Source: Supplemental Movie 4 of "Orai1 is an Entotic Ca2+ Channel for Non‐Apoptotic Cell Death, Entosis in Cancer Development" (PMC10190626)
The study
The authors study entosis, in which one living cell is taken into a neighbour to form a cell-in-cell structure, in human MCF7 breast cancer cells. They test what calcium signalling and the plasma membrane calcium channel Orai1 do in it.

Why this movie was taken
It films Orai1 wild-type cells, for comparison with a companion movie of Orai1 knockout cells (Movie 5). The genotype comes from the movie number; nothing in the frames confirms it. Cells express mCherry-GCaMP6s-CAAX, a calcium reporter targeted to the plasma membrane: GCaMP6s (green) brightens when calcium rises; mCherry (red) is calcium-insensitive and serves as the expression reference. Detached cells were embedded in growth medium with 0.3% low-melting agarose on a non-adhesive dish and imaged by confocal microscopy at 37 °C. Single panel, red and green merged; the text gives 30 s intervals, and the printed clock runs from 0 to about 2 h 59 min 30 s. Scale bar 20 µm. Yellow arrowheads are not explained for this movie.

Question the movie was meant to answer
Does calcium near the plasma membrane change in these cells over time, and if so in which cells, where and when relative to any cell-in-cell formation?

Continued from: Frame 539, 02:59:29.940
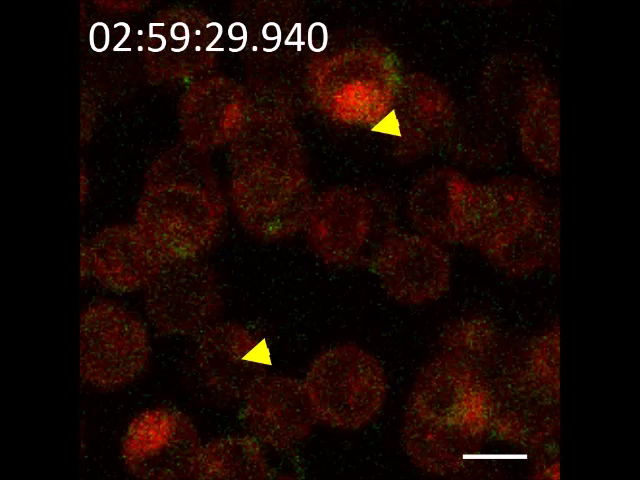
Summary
Detached MCF7 cells round up and adhere. Three of them pulse calcium again and again: in the upper-arrowhead, lower-arrowhead and lower-edge cells GCaMP6s rises about two- to sevenfold across the cell while mCherry stays steady. Almost every pulse fills a single 30 s image, so calcium is raised and cleared within a minute, then again after 1–1.5 minutes in the fast runs. There are roughly 50–65 pulses per cell. At least three other cells fire once or a few times. Touching neighbours stay dim, and the three firers coincide no more often than chance, so each fires on its own. ER release, Orai1 entry or both could supply the calcium.

Two firers join candidate cell-in-cell structures. From about 02:06 the lower-arrowhead cell is bent into a crescent around a neighbour. The upper-arrowhead cell elongates by 02:22:30 and pushes into its upper neighbour, fastest from 02:37 to 02:42, the pair shortening from about 45 to 30 µm. Actomyosin probably drives this. No rim closes behind it: probable, incomplete entosis.

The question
Largely yes. Calcium changes throughout, in the repeat firers above all. The likely invader fires from 07:00 to 02:34:30, ending minutes before its fast advance, and is silent while it enters. The likely receiver at the lower arrowhead fires strongly until 02:04:30, weakly as it is indented, and last, faintly, at 02:19. The lower-edge cell fires to the end without joining any structure, so firing is not sufficient for entry.

Pulses fill whole cells, and in the invader they show no consistent bias toward its future host, so a purely near-membrane change is not resolved. Complete internalisation and calcium source are not shown. In the companion knockout movie the same detection finds about a tenth as many strong pulses (7 against 71), which fits a need for Orai1, though from one field each.

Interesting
1. GCaMP6s-rich, mCherry-poor patches persist at cell edges for an hour or more, one on the invader's host from about 01:30 to the end. In other cells Orai1 raises calcium in expanding blebs (PMC7817837), but those are brief, so leaky blebs or fragments are possible; confidence in persistence high, in cause low. Test with Orai1 inhibition, a membrane dye and z-stacks.

2. The upper pair's firer is the mover and the lower pair's firer is the receiver, and both go quiet as overlap develops. Pulsing may prepare a cell for either role, then be shut off by mechanical load or store loss; low confidence, two pairs. Test with z-stacks, optical calcium control and differently labelled cells.

3. The corner cell touching the lower-edge firer keeps a bright mCherry mass off-centre in a dimmer round outline from about 01:30 to the end. It could be a completed cell-in-cell structure or overlapping cells; low confidence. Test with z-stacks.

